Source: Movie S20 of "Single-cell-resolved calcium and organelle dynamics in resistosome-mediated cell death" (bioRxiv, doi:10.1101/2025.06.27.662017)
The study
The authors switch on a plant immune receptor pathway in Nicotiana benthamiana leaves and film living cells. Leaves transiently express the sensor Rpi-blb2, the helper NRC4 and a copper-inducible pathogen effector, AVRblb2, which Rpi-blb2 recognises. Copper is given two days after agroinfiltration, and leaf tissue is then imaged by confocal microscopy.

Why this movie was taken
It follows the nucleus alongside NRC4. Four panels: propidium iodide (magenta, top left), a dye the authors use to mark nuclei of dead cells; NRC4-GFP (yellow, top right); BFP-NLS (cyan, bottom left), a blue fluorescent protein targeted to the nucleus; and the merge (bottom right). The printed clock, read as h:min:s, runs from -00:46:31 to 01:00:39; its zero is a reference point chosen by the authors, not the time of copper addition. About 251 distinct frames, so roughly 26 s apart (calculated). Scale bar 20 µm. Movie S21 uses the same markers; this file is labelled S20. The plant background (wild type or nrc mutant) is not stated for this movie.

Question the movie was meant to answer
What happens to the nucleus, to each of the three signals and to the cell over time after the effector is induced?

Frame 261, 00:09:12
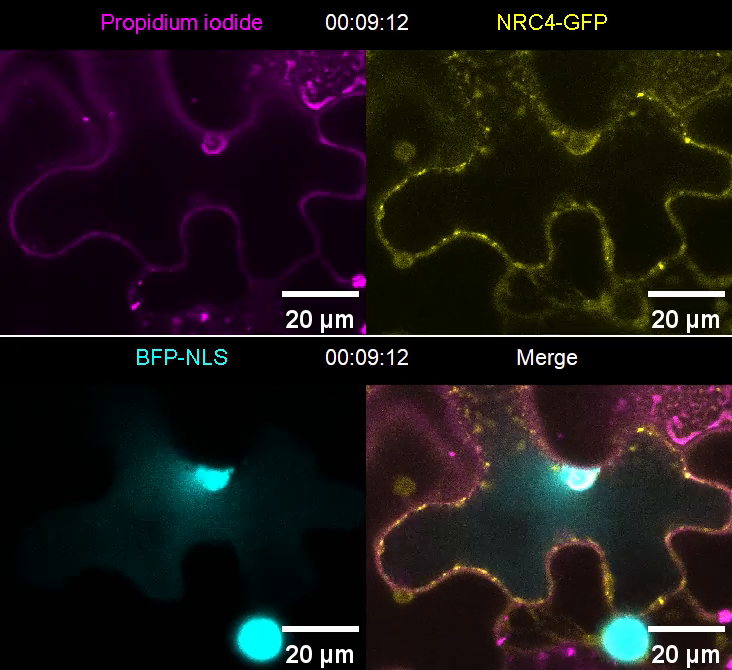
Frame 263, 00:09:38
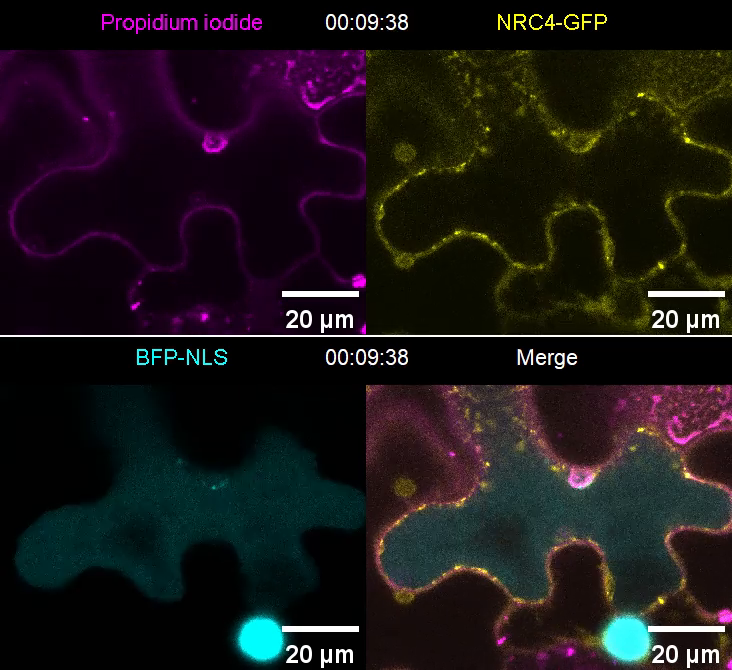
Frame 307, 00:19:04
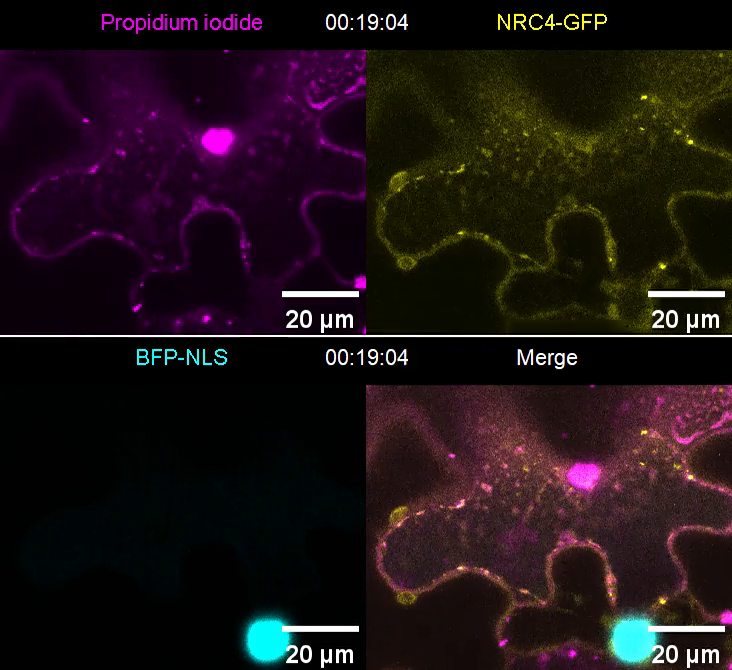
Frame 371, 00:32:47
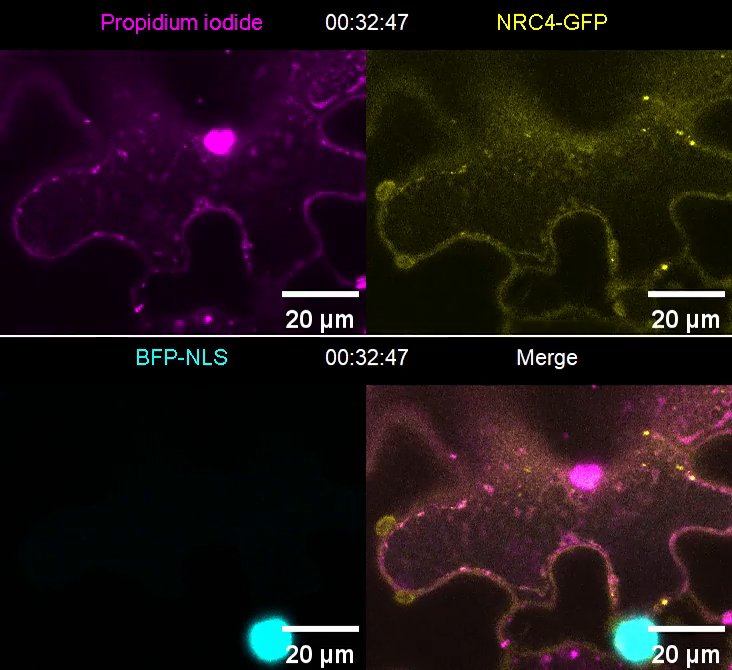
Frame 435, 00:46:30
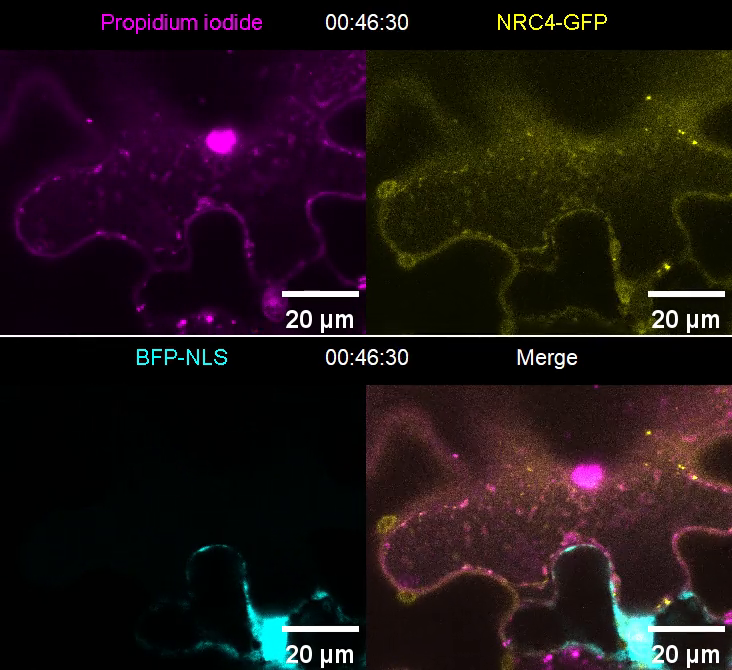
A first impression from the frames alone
Nuclear confinement fails minutes before the vacuole in two successive deaths. Seen: BFP-NLS escapes into cytoplasmic pockets at about 00:03:25 in the central cell, but the lumen floods only from 00:08:46-00:09:12. In the lower cell the leak is at about 00:40:29 and the lumen hazes at about 00:50:30. Both lumens stay dark in between. Inference: nuclear barrier loss is an ordered early step and not a result of vacuolar lysis, with a cell-specific lag of about 5.5 and 10 min. Established: vacuolar collapse is often treated as an executioner in plant hypersensitive death. Escape could reflect failed import with passive efflux through pores, since BFP is small, and need not mean envelope rupture. The near one-frame onset in the central cell favours an abrupt event. Only two cells show it.

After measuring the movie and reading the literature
Nucleus leaks minutes before the vacuole bursts
In four of four dying plant cells that could be followed, a blue nuclear protein filled the thin cytoplasm and flooded the central vacuole only about 5 to 16 minutes later, an order the source paper already reports.

What cannot be tested comes first. No movie opened carries a tonoplast marker and BFP-NLS in the same cell, cargo size was not varied, and the signal is clipped. Cause and mechanism are therefore untested here.

What is seen is an order, in four of four dying cells in two movies. In the central cell of S20, blue nuclear protein reaches small cytoplasmic pockets at 00:03:25, and the vacuole floods at 00:08:46-00:09:12. In the lower cell the cytoplasm fills at 00:40:30 and the lumen steps up at about 00:50:15. In S21 the lags are about 12.5 and 16 min. The nucleus of one S21 cell is not clearly in view, so exit from the nucleus is seen in three of the four. NRC4-GFP and PI do not change as BFP reaches the pocket, so this is not a focus shift.

Several measurements go against the first reader's wording. Lumens creep slightly brighter before they flood in the lower S20 cell and both S21 cells. The central cell's pocket loses its BFP and some NRC4-GFP at 00:06:38-00:07:29, before the flood, which the authors mark as local tonoplast breakdown. Much label stays in the nucleus until then. Lumen NRC4-GFP does not rise at the flood. In other cells, the tonoplast marker fades as puncta appear and strands vesiculate slightly earlier (Fig 6F-G), although another series keeps 97.6% coverage at 5 min (Fig S11D). Tonoplast damage may thus begin before the nuclear leak; what comes later is bulk rupture. The claim that survives is narrow: in these four cells, protein fills the cytoplasm before the vacuole floods. Pore efflux, a small breach and slow equilibration all remain open.

The paper reports this. Its text says BFP was first restricted to the cytosol and then dispersed as the tonoplast ruptured. Fig 7A shows this cell, and Fig 7B times both events in 23 cells, though unpaired and overlapping. Fig S12, S13C and S15 repeat, plot and model it. Nuclear label leaking into cytoplasm was also described in wounded and herbicide-treated Arabidopsis in 2005, whereas lace plant death shows tonoplast rupture before nuclear shrinkage.

Verdict: real, repeated, and already in the source paper. What is left is a few extra lags and an unresolved two-step release idea.

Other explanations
1. Import failure plus passive pore efflux, no rupture (about 35% for the first leak; compatible with 3). For: small BFP; much label stays in the nucleus until the flood. Against: onset within about one sample in both S20 cells, but the S21 right rim rises over about 1.5 min, so abruptness is not general; PNET2 spreads at a similar time in another cell, but it marks the outer membrane, continuous with the fragmenting ER.
2. Early small tonoplast leak hidden by dilution and clipping (about 30% before the nuclear leak). For: Fig 6F-G, lumen creep, pocket loss without lumen brightening. Against: cytosolic BFP stays confined for minutes; TPK1 fading may be loss of marker, not of barrier.
3. Two-step nuclear release (about 50%). For; the S21 nucleus stays bright until about 21:30. Against: saturation, and slow equilibration with a thin cytosol looks the same.
4. Focus, drift or splice artefact (below 3%). Against: NRC4-GFP and PI unchanged when BFP reaches the pocket; neighbour nucleus stable.

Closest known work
Nearest: source preprint 10.1101/2025.06.27.662017 (opened): same cell, order and reading, plus n = 23. Left as new: only per-cell lags for the lower S20 cell and the two S21 cells, and the tension between early TPK1 loss and late flooding; no new biology is established.
PMC1087855 (opened passages): wound and herbicide death in Arabidopsis; nuclear marker N7 released into the cytoplasm before late PI staining. Same early nuclear leak; different trigger, no vacuole-rupture timing in the passages read. Leakage without contraction after chloroxynil argues against simple squeezing out.
PMC3466136 (opened passages): lace plant developmental death; tonoplast rupture precedes nuclear shrinkage, a contrast in order.
PMC11467418 (opened passages): PML5 receptor at the vacuole; no such ordering found in the passages read.

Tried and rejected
Focus or drift as cause of the leak: rejected. Pocket loss as a focus change: unlikely, PI and outline stay, but GFP falls only about 16% against BFP 85%, so local tonoplast breakdown is the authors' reading and not proved here. NRC4-GFP gives no support for rupture: lumen GFP stays 14.1-14.8 through the flood, expected if little NRC4 is soluble, but untested. A check used a wrong panel offset; its GFP, PI and shift values are discarded. A check right-rim and lumR2 ROIs were contaminated by on-screen labels; a check repeats the rim off-label and moves the onset from about 8:08 to about 5:15 (lumR_b at frame 181 still hits a label). Release kinetics were not fitted: saturated.

